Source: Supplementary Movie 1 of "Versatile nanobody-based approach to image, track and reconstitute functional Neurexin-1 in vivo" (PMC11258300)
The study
The authors put a small epitope tag, the ALFA tag, into the intracellular part of the Drosophila synaptic adhesion protein Neurexin-1 (Nrx-1). They use a nanobody that binds this tag (NbALFA) to study where Nrx-1 is located and how it works in living animals.

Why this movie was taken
It is live imaging of a nerve bundle in a dissected third-instar larva. Nrx-1-Gal4 drives both ALFA-tagged Nrx-1 (UAS-Nrx-1-AT) and a cytosolic nanobody fused to the red fluorescent protein mScarlet (UAS-Nb-mScarlet). The single channel, shown in grey, is mScarlet: it reports the nanobody, whether free in the cytoplasm or bound to tagged Nrx-1. A separate movie shows the control with untagged Nrx-1. Such bundles contain motor axons, which project away from the ventral nerve cord (VNC), and sensory axons, which project towards it; the frames shown do not mark which end faces the VNC. Two-photon time series of a single plane, one frame every 5 s, printed clock 0 to 595 s. Scale bar 10 µm.

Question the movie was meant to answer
How is the mScarlet signal distributed along the axons, and what, if anything, changes over time?

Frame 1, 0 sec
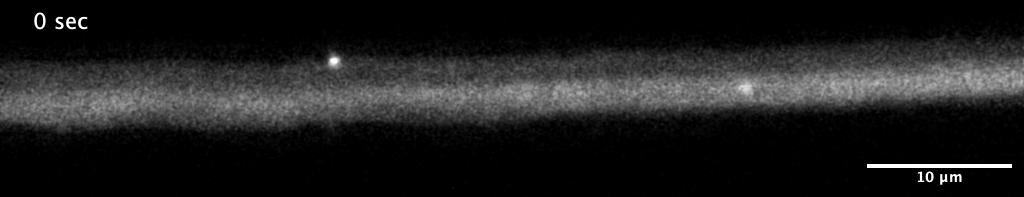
The nerve carries axons that make Nrx-1 in distant cell bodies and must ship it along microtubules to reach their synapses. Nrx-1 is a transmembrane protein, so it should travel in the membrane of transport vesicles with its intracellular tail, and therefore the ALFA tag, facing the cytoplasm. Cytosolic Nb-mScarlet can bind it there, and a vesicle with many tagged copies should stand out as a bright spot against unbound nanobody. The experiment asks whether such carriers exist and whether they move. Kinesins generally drive axonal cargo away from the cell body and dynein drives it back; in this nerve, motor and sensory axons run in opposite directions, so direction along the nerve alone would not identify the motor.

At the start, most Nb-mScarlet is spread continuously along the axons, as expected for nanobody that is free or bound to Nrx-1 too dispersed to resolve. The signal is stronger along one side of the nerve, probably because those axons express more or lie better in the focal plane. Two compact spots stand out about 28 µm apart, an intense one at the nerve's edge and a fainter one within the brighter axons. They could be Nrx-1 carriers, stationary deposits or nanobody aggregates; one frame cannot distinguish these. The close-up stretch shows only grainy, diffuse signal and no clear carrier.

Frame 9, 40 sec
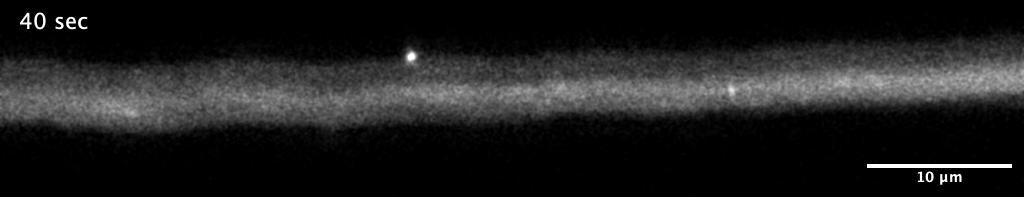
At least one Nb-mScarlet-rich structure is being transported along the nerve. The intense spot at the nerve's edge advances about 5 µm towards the fainter one in 40 s without reversing, while the grain of the diffuse axons around it shifts by less than about 0.3 µm, so the spot is travelling through the tissue rather than drifting with it. This rules out a stationary deposit.

Its pace is uneven, averaging about 0.13 µm/s: slow for the first 15 s, roughly 0.2 µm/s from 15 to 30 s, then slower again. Persistent but variable movement suggests a microtubule motor whose runs are broken by pauses or drag. The net speed is low for fast axonal transport; TKV receptor vesicles in fly larval nerves average nearly 1 µm/s (PMC4134223). Its cargo is probably a membrane carrier packed with tagged Nrx-1, though a moving nanobody aggregate remains possible.

The fainter spot moves both ways, about 1 µm towards its own end of the nerve and then 2.5 µm back towards the bright one from 10 to 20 s, ending 1 µm from its start. The nerve bends slightly at 20 s, but too little to account for this, so motors probably pull it too, without clear net direction yet. A much weaker speck far behind the bright spot advances about 4 µm the same way from 25 to 40 s (0.28 µm/s), possibly a third, smaller carrier. The diffuse pool persists.

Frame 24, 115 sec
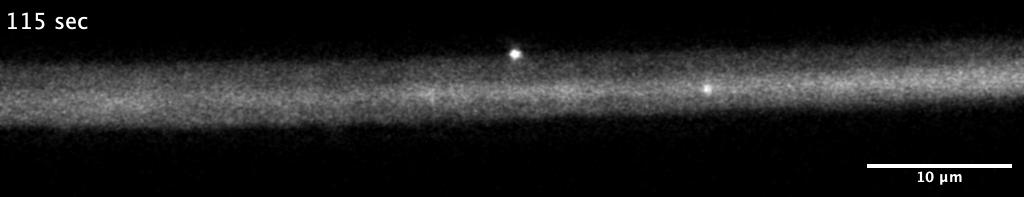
Both bright Nb-mScarlet structures prove to be stop-and-go cargo, and the fainter one also reverses. The bright one advances about 7 µm, but it stalls from 65 to 80 s and then covers nearly 4 µm in the last 15 s (about 0.25 µm/s), as expected if motors repeatedly detach, meet obstacles or re-engage.

The fainter structure shuttles. It moves 2.4 µm towards the bright one from 95 to 100 s, returns 2.1 µm by 105 s, then moves 2.8 µm towards it again from 110 to 115 s, about 0.4 to 0.55 µm/s each way, ending 1.7 µm nearer. Earlier steps of 1.4 to 1.7 µm also go both ways. The surrounding axons shift by less than about 0.4 µm throughout, so nerve drift cannot explain this. Opposing motors on one cargo are the likely cause; vesicles carrying only dynein and a kinesin reverse in this way in vitro (PMC10662051). The gap shrinks from about 22 to 13 µm.

A third, much dimmer carrier follows the bright one through the brighter axons. It covers about 21 µm between 40 and 115 s at a fairly steady 0.28 µm/s, and closes from about 19 to 6 µm behind it, so carriers heading the same way keep different paces. The diffuse pool shows no clear redistribution.

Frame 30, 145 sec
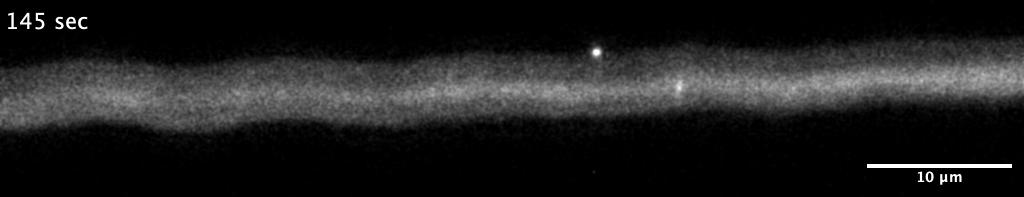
The bright Nb-mScarlet structure makes its most sustained run so far, consistent with motor-driven transport of one intact cargo. It advances about 5.7 µm in 30 s (0.19 µm/s) along the same edge of the nerve, speeding up with each step to about 0.36 µm/s from 130 to 135 s. It stays compact and bright, with no visible splitting or shedding of nanobody.

It then nearly stalls from 135 to 140 s, while the fainter spot jumps about 1.3 µm the opposite way in that same step. The surrounding axons barely shift (less than about 0.3 µm), so the motor pause and the jump are probably both real and independent. The fainter spot otherwise moves little and ends about 1.9 µm nearer the bright one; its large reversals have stopped for now, leaving a net drift in one direction.

The gap shrinks from about 13 to 6 µm. The nerve turns wavy only at 145 s, probably from tissue movement, which makes the very last step less reliable. The dim carrier following the bright structure gains roughly 2 µm by 120 s and is then lost in the diffuse signal, which persists.

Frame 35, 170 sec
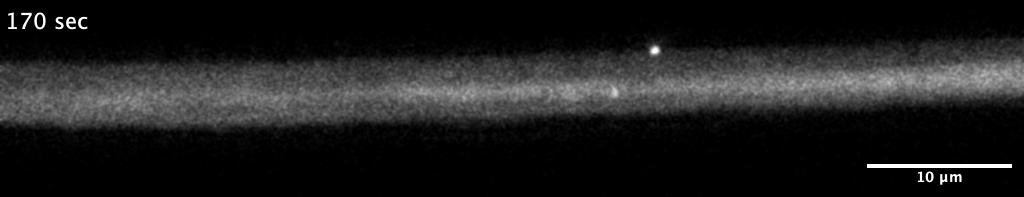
The two Nb-mScarlet structures pass each other, showing that the nerve carries this cargo in both directions at once. The fainter spot stays nearly still until 155 s, then runs about 4.3 µm in 15 s, quickening from roughly 0.2 to 0.34 µm/s without reversing. After its earlier shuttling, its net direction is now clear: the nerve has largely straightened, and from 165 to 170 s the two spots move about 1.2 and 1.7 µm in opposite directions, which shared drift cannot produce.

The bright structure advances about 4 µm, but nearly stalls from 155 to 165 s while its neighbour runs, so motor engagement is regulated separately on each cargo. They draw level at about 165 s yet remain about 3 µm apart across the nerve, without merging, as expected for separate axons. Kinesin and dynein, or one motor type in oppositely oriented axons, would both fit. The fainter spot's curved shape at 170 s may reflect a stretched carrier or movement during scanning.

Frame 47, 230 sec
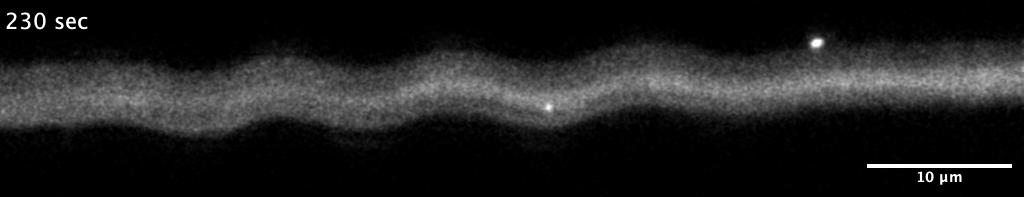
The two Nb-mScarlet structures keep their opposite directions after passing, as expected if each cargo's net direction is set independently within its own axon. The bright one advances about 11 µm in 60 s (0.19 µm/s): it slows between 180 and 190 s, then resumes at 0.2 to 0.3 µm/s until 220 s, still compact and with no visible shedding.

The fainter one moves about 2 µm the opposite way by 190 s, then almost stops from 200 to 220 s while its neighbour covers nearly 5 µm. The nerve is straight then, making this the cleanest pause so far; its motors may be disengaged, balanced or blocked. Its return to a compact spot by 180 s makes lasting stretching of the carrier unlikely.

It then restarts: it covers about 1 µm by 225 s while the nerve is still straight, and another 1.1 µm by 230 s, when the nerve has buckled into waves, probably because nearby muscle contraction shortened its path. Only that second step, and the bright structure's slowing in it, may partly reflect tissue displacement. The diffuse pool persists.

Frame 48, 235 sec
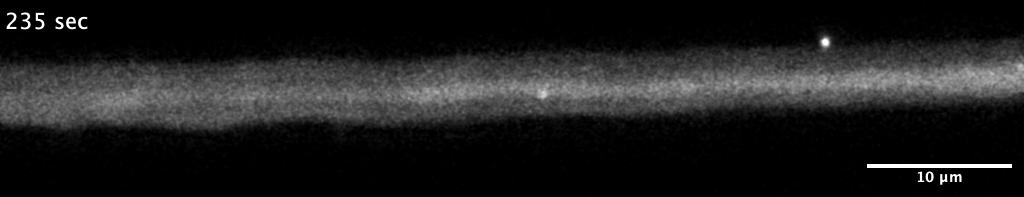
The nerve springs straight within 5 s, flattening waves several micrometres long, while its axons stay continuous. This quick recovery suggests the buckling was elastic slack that was taken up when the nearby muscle relaxed or shifted, although no muscle is visible here.

Straightening also tests the last steps of cargo movement. The fainter Nb-mScarlet structure does not spring back from its 2 µm jump but ends about 0.4 µm further the same way, so at least part of that jump was probably real transport. The bright structure advances only about 0.6 µm (0.13 µm/s), with no catch-up leap, so its recent slowing was probably partly real too. The gap grows by about 1 µm, but unfolding the nerve could supply some of that, so neither small step is firm evidence of motor activity.

The fainter structure dims, more likely because it moved within the focal plane's depth than because it lost nanobody. The diffuse pool persists.

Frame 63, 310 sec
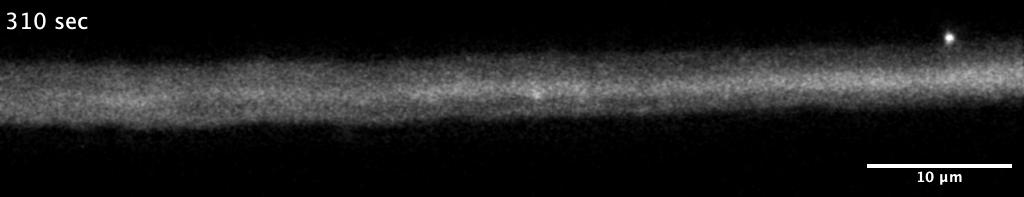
The two bright Nb-mScarlet structures now behave very differently: one keeps travelling while the other is effectively parked. The bright one covers about 8.5 µm in 75 s (0.11 µm/s). It barely advances until 250 s, moves at about 0.1 to 0.15 µm/s until 285 s, slows until 300 s, then runs at roughly 0.3 µm/s. The fainter one only jitters by about 0.5 to 1 µm, ending close to its start. The two do not step together consistently and the surrounding axons shift little, so the bright one's slow and fast phases are probably its own.

The fainter cargo's long pause in a straight nerve suggests inactive or balanced motors, or tethering. That it never springs back supports its earlier jump being partly real transport.

A further, weaker carrier enters within the brighter axons from the end the bright one is approaching. It creeps about 5 µm the opposite way and draws level with the bright one near 310 s, about 3 µm across the nerve, so traffic in both directions is not limited to the first pair.

The bright structure rides just beyond the visible diffuse signal, so its axon probably contains little free nanobody or lies partly out of focus; a location in wrapping glia cannot be excluded. The diffuse pool persists.

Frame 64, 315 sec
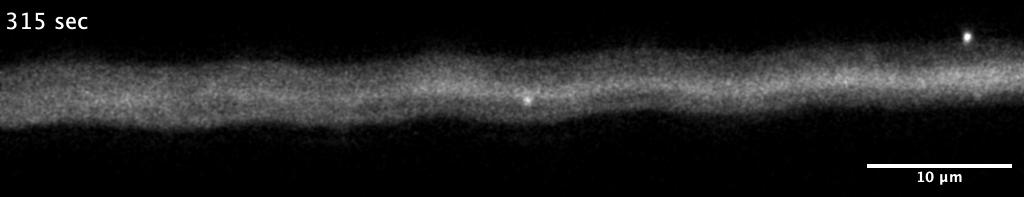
The bright Nb-mScarlet structure keeps up its renewed run, advancing about 1.2 µm in 5 s (0.24 µm/s) and staying compact, as expected for one intact cargo with its motors still engaged. The nerve around it stays fairly straight, so little of this step is likely to be local bending.

Further back, the nerve buckles again into shallow waves, probably because nearby muscle contracted. The fainter structure moves about 0.6 µm the opposite way, within its earlier jitter, so this does not show that its transport has restarted. The gap between the two still grows by about 1.8 µm, to roughly 30 µm. Buckling would tend to draw them together, so real cargo movement probably accounts for most of the separation.

The fainter structure also becomes sharper and brighter as the nerve bends, more likely by moving back into focus than by gaining nanobody within 5 s. This fits the earlier view that its dimming was a focus effect. The diffuse pool persists.

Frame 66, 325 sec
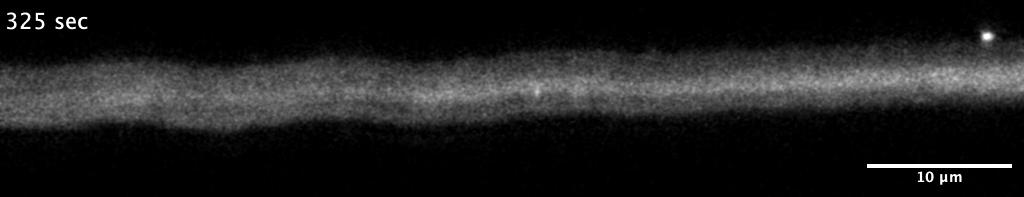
The bright Nb-mScarlet structure keeps moving by motor-driven transport, while the fainter one is carried by the nerve and stays effectively parked. From 315 to 320 s the nerve straightens, and the fainter structure shifts about 0.7 µm in the bright one's direction. This cancels its previous 0.6 µm step, so that step was probably elastic tissue displacement rather than restarted transport. The bright structure gains only about 0.4 µm in this step, too little to separate from the nerve's shift.

From 320 to 325 s it advances about 1 µm (0.2 µm/s) while the fainter one holds position, and the nerve between them is nearly straight, so this is better evidence of active transport. Waves return only further back, suggesting that muscle pulls on the nerve repeatedly and locally.

The fainter structure looks briefly oblique, then dims as its stretch of nerve flattens, again more likely a change of focus or movement during scanning than nanobody loss. The diffuse pool persists.

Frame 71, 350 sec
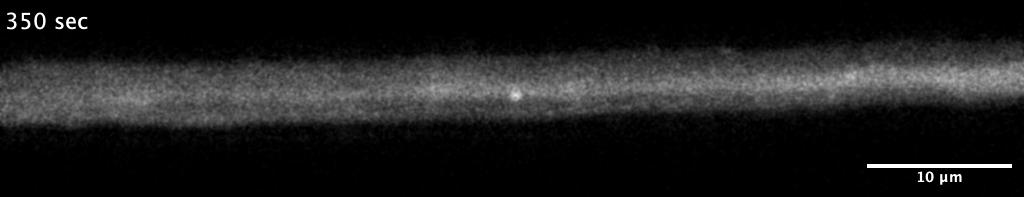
The bright Nb-mScarlet structure finishes its visible journey still under motor-driven transport. It advances about 1.2 µm, then at least 1 µm, in two successive steps (0.2 to 0.24 µm/s), reaches the limit of the imaged stretch at 335 s and is gone by 340 s. It stays compact and bright to the last, so it was carried out of view rather than dispersing.

The fainter structure moves about 1.5 µm the opposite way from 325 to 330 s. The nerve straightens in that step, so tissue displacement may contribute, but it does not spring back, suggesting some real transport. It then stays within about 0.4 µm until 350 s, so it is mostly paused. Its sharper, brighter appearance probably reflects better focus.

Two weaker carriers show that traffic continues both ways. The one that entered within the brighter axons has sped up, covering nearly 6 µm in 25 s (0.23 µm/s) in the fainter structure's direction. Along the edge the bright structure used, a dim speck appears by 340 s and covers about 5 µm in 10 s the bright one's way (0.5 µm/s), the fastest sustained carrier so far. The diffuse pool persists.

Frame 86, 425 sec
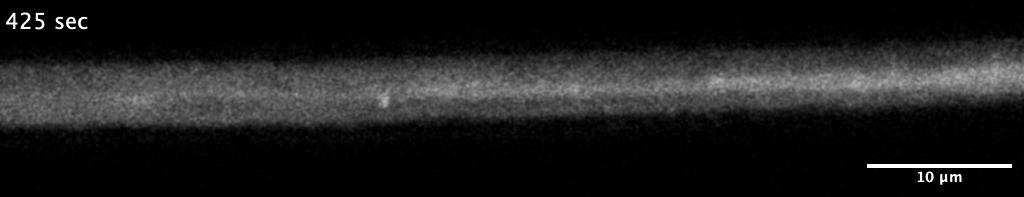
The fainter Nb-mScarlet structure, long mostly parked, resumes sustained transport, so its pause was reversible and its motors or microtubule track still worked. It travels about 9 µm in 75 s (0.12 µm/s) in its original direction. Its pace rises from about 0.14 µm/s before 360 s to 0.28 µm/s until 375 s. It then halts for about 10 s, runs about 2.4 µm by 400 s, halts until 420 s with backward slips of about 0.5 µm, and advances again, so the run is itself stop-and-go.

The nerve is nearly straight from 360 s, and a broad diffuse patch ahead of the structure stays within about 1 µm, so tissue drift cannot explain the journey. The structure briefly looks elongated, including at 425 s, but it was compact in between, suggesting motion during scanning more than lasting splitting.

The weaker carrier far behind it moves the same way in its own rhythm: about 6 µm by 380 s (0.2 µm/s), a pause until about 400 s, then roughly 3 µm by 415 s before slowing. The dim speck at the opposite edge keeps going the other way until 365 s, making about 13 µm in 25 s since 340 s (0.5 µm/s), and is then lost. The diffuse pool persists.

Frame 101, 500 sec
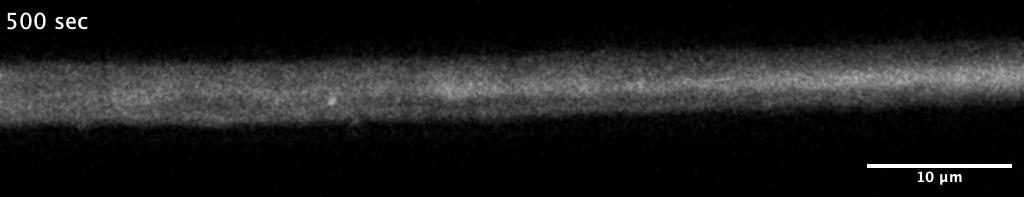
The fainter Nb-mScarlet structure goes through another pause and restart, so stop-and-go transport looks like a recurring property of this cargo. It covers about 3.7 µm in its usual direction: roughly 1 µm by 440 s, almost nothing until 475 s, then about 0.6 µm by 490 s and nearly 2 µm in the last 10 s (0.19 µm/s). The nerve stays almost straight, and the diffuse patch ahead barely shifts, so the pause and the final run reflect the cargo itself. Its motors may have detached, been balanced by opposing motors, or met an obstacle. The structure is compact again by 440 s, which supports reading its earlier elongation as temporary.

The weaker carrier far behind keeps the same direction: it creeps about 1 µm until 475 s, then covers about 4.5 µm by 500 s (0.18 µm/s). Its continuous path since it entered view makes it a genuine third cargo rather than noise. A still dimmer speck at the nerve's edge, between these two, travels about 10 µm the same way from 440 to 495 s with a halt at 465 to 475 s, probably another carrier. The diffuse pool persists, with no clear redistribution.

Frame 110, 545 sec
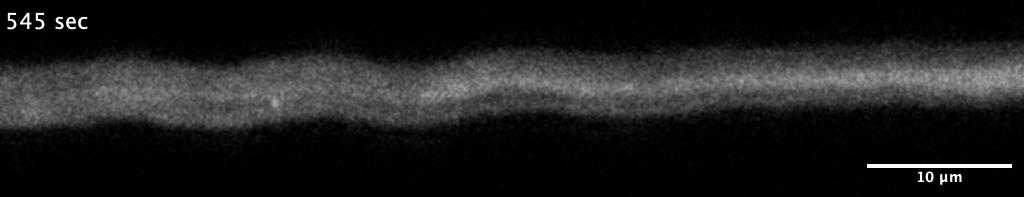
The fainter Nb-mScarlet structure pauses again and then restarts in its usual direction, another cycle of the stop-and-go transport seen earlier. From 500 to 520 s it stays within about 0.5 µm of its start, even as the nerve briefly buckles and straightens, so its last run ended rather than slowed gradually. It then advances about 1 µm by 530 s and 1.3 µm by 540 s (0.10 to 0.13 µm/s), while a diffuse patch behind it holds position, pointing to re-engaged motors rather than tissue drift.

The final 5 s brings a 1.8 µm jump (0.36 µm/s), but the nerve buckles strongly around the structure just then, probably from nearby muscle contraction, so displacement may account for some of it.

The weaker carrier far behind gains about 1.3 µm by 510 s, then parks for the remaining 35 s within about 0.4 µm, so long pauses are not peculiar to one cargo. The dim edge speck between the two also stops, near 520 s. The diffuse pool persists, bending with the axons rather than redistributing along them.

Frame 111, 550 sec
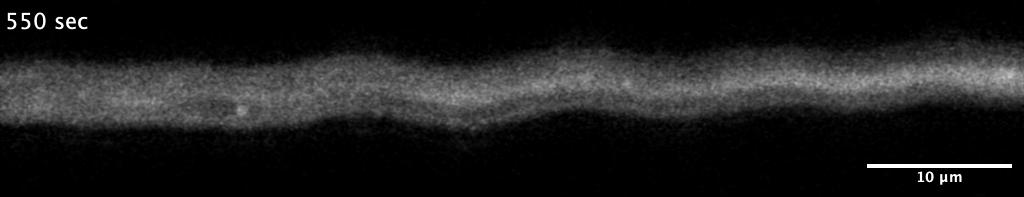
The fainter Nb-mScarlet structure probably continues the run that began before this interval, gaining another 2.3 µm or so in its usual direction within 5 s. It does not spring back as its own stretch of nerve straightens, which supports reading part of the previous 1.8 µm jump as real transport rather than temporary displacement by the buckle.

The apparent pace, about 0.46 µm/s, is faster than its recent runs and should not be taken as pure motor speed, because unfolding axons may have carried it along. Still, the brighter axon stretch behind it does not follow, shifting little or slightly the other way, so wholesale sliding of the nerve is unlikely. The structure stays compact, as expected for one intact cargo.

The buckles now lie further back, suggesting that slack was redistributed along the nerve, probably by muscle movement. The weaker carrier parked there keeps its place along the axons while they bend, so it moves with its axon and its motors stay idle as the other cargo runs. The diffuse pool bends with the axons but persists.

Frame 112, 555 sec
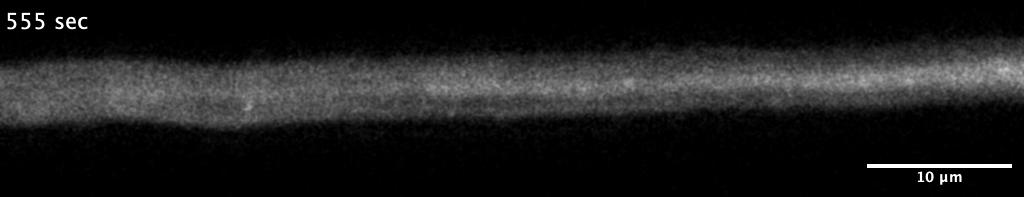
The fainter Nb-mScarlet structure stops advancing and ends about 0.4 µm back, so its rapid run appears to have ended or been interrupted. The backward step is within its usual jitter. It also coincides with the nerve springing nearly straight, leaving only a shallow bend around the structure, so tissue displacement explains it at least as well as a switch to the opposing motor.

More telling is what it does not do: although the large buckles flatten, the structure keeps most of its previous 2.3 µm gain. This supports active transport as a major part of that step, though its apparent speed remains unreliable.

The structure looks dimmer and slightly oblique, more likely from movement during scanning or a change of focus than from splitting or nanobody loss within 5 s. The weaker carrier further back stays within about 0.1 µm, as expected for a cargo that travelled in earlier and has been parked since about 510 s. The diffuse pool straightens with the axons, without clear redistribution.

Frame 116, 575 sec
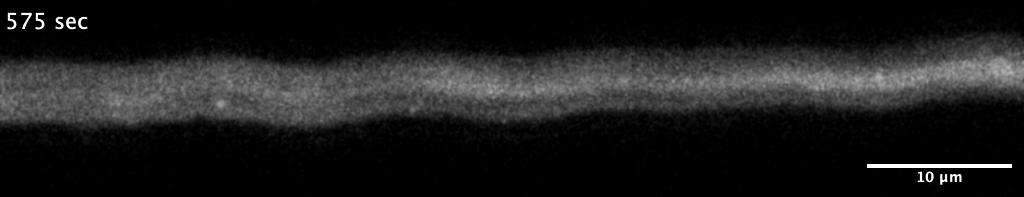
The fainter Nb-mScarlet structure completes another short run and then stops, so its stall by 555 s was an interruption rather than the end of transport. It gains about 0.6 µm in its usual direction by 560 s, then 1.6 µm by 565 s (0.32 µm/s). The nerve is straight in that second step and the parked carrier further back holds position, so this is good evidence of motor-driven movement. It also shows that the cargo can approach its recent fast pace without help from buckling.

From 565 to 575 s it shifts less than about 0.2 µm, even as the nerve folds into waves in the last 5 s. Its motors have probably disengaged or become balanced, and buckling need not displace a cargo along its axon.

The structure is round again by 560 s, arguing against splitting. The dim edge speck between the two cargoes seems to move again, about 2.7 µm the same way by 575 s, but it is weak and the last of this coincides with the folding. The diffuse pool bends with the axons without clear redistribution.

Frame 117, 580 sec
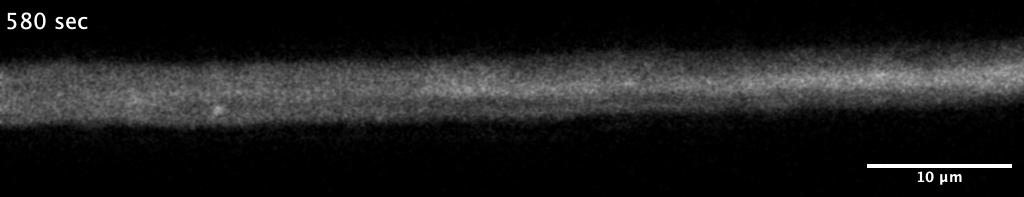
The fainter Nb-mScarlet structure stays effectively paused while the nerve springs straight around it. It shifts only about 0.3 µm in its usual direction, within its usual jitter, and its small sideways shift probably comes from the waves flattening. Its place along the nerve therefore barely changes through both the folding and the unfolding, which supports the view that buckling can bend an axon without moving its cargo far along it. The pause has now lasted about 15 s, so its motors are probably still disengaged, balanced or blocked.

The structure looks slightly oblique and less round, as it did after the nerve last straightened, so movement during scanning or a change of focus is more likely than splitting.

The weaker carrier further back is still at the place it reached by about 510 s, so both cargoes are parked in a straight nerve. The diffuse pool straightens with its axons and stays grainy and continuous, without clear redistribution.

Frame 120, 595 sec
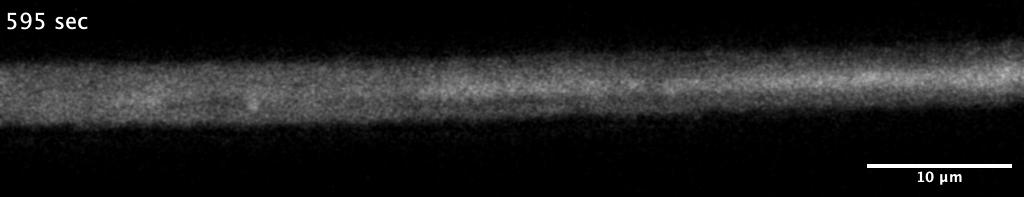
The fainter Nb-mScarlet structure appears to reverse direction, its first large backward step since it shuttled back and forth early in the movie. It creeps back about 0.3 µm by 585 s, holds until 590 s, then covers about 2 µm by 595 s (0.4 µm/s) against its usual direction. The nerve is nearly straight throughout and the parked weaker carrier shifts only about 0.1 µm in that step, so drift or unbuckling cannot explain most of it.

Mature Drosophila axons have microtubules of uniform polarity, plus ends away from the cell body (PMC4739764), so a reversal within one axon probably means that the opposing motor, kinesin or dynein, took over on the same cargo. The paused state beforehand fits such a switch. This episode rests on a single final step, and another carrier appearing as the first left focus is not excluded, but reversals of similar size around 100 s make a true reversal plausible. The structure looks slightly elongated at 595 s, probably from moving during the scan.

The diffuse pool ends as it began, unresolved and without clear redistribution. Against it, two bright structures and a few weaker ones, probably carriers of tagged Nrx-1, moved long distances in both directions.

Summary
Axons must ship Nrx-1 between cell bodies and distant synapses. Here most Nb-mScarlet stays diffuse along the axons, either free or bound to unresolved Nrx-1, while compact structures, probably Nrx-1-bearing carriers, travel both ways within the nerve. The brightest advances about 45 µm in 325 s (0.14 µm/s on average), with slow phases and faster runs of 0.2 to 0.36 µm/s, and leaves view by 340 s. A fainter one first shuttles back and forth by 2 to 3 µm, then moves the opposite way, and the two pass at about 165 s without merging. It travels about 35 µm by 550 s in bursts: it is mostly parked from about 235 to 350 s, then alternates runs and pauses, with another probable reversal at 590 to 595 s. Weaker carriers use the same nerve. One goes the bright one's way at 0.28 µm/s from 25 to 120 s. One enters around 230 s, covers about 28 µm in the fainter one's direction and parks from 510 s. One runs about 13 µm the bright one's way at 0.5 µm/s from 340 to 365 s. Motors are the likeliest drivers, because these structures move while the surrounding axons stay in place. The nerve repeatedly buckles and springs straight, probably pulled by muscle, which makes some single-step speeds unreliable.

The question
The mScarlet signal is mainly continuous and diffuse along the axons, with two bright and at least three dimmer moving structures. The diffuse pool shows no clear redistribution; what changes is the position of these structures, which move in opposite directions with pauses. Comparing 0, 230 and 325 s shows both bright displacements, 165 to 170 s shows the passing, and 350, 430 and 510 s show the third carrier's progress. The separate control movie with untagged Nrx-1 shows no comparable moving structure, so the carriers depend on the tag and are unlikely to be aggregates of nanobody alone. That nerve is somewhat dimmer and is one example, and nothing here marks membrane, so clusters of overexpressed tagged Nrx-1 are not excluded. The movie cannot assign anterograde or retrograde movement, because the VNC end and axon types are unmarked.

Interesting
First, the fainter structure reverses around 95 to 115 s, parks for long periods, restarts and probably reverses again at the end. This could mean opposing motors share one cargo; dynein and a kinesin alone can make vesicles pause and reverse in vitro (PMC10662051). Pausing and the early reversals are well supported; the last rests on one step. Faster imaging of single labelled axons of known orientation, with kinesin or dynein knockdown, would test it.

Second, the bright structure travels at, and later just outside, the edge of the visible diffuse signal. Its axon may hold little free nanobody, or it may lie partly out of focus or within glia. It could be a biosynthetic carrier, or an endosome or degradative organelle that has concentrated label. I am confident of its position but unsure of its identity. Volume imaging with axon and glial markers, plus Rab7, LAMP1 and Atg8 reporters, would help.

Third, carriers differ in brightness and pace: the two bright ones average about 0.1 µm/s, while a dim one holds 0.5 µm/s, nearer the almost 1 µm/s reported for TKV vesicles in larval axons (PMC4134223). Large, slow cargo and small, fast cargo may be different organelles, though a handful of tracks cannot settle it; one frame per 5 s would also miss many fast carriers.

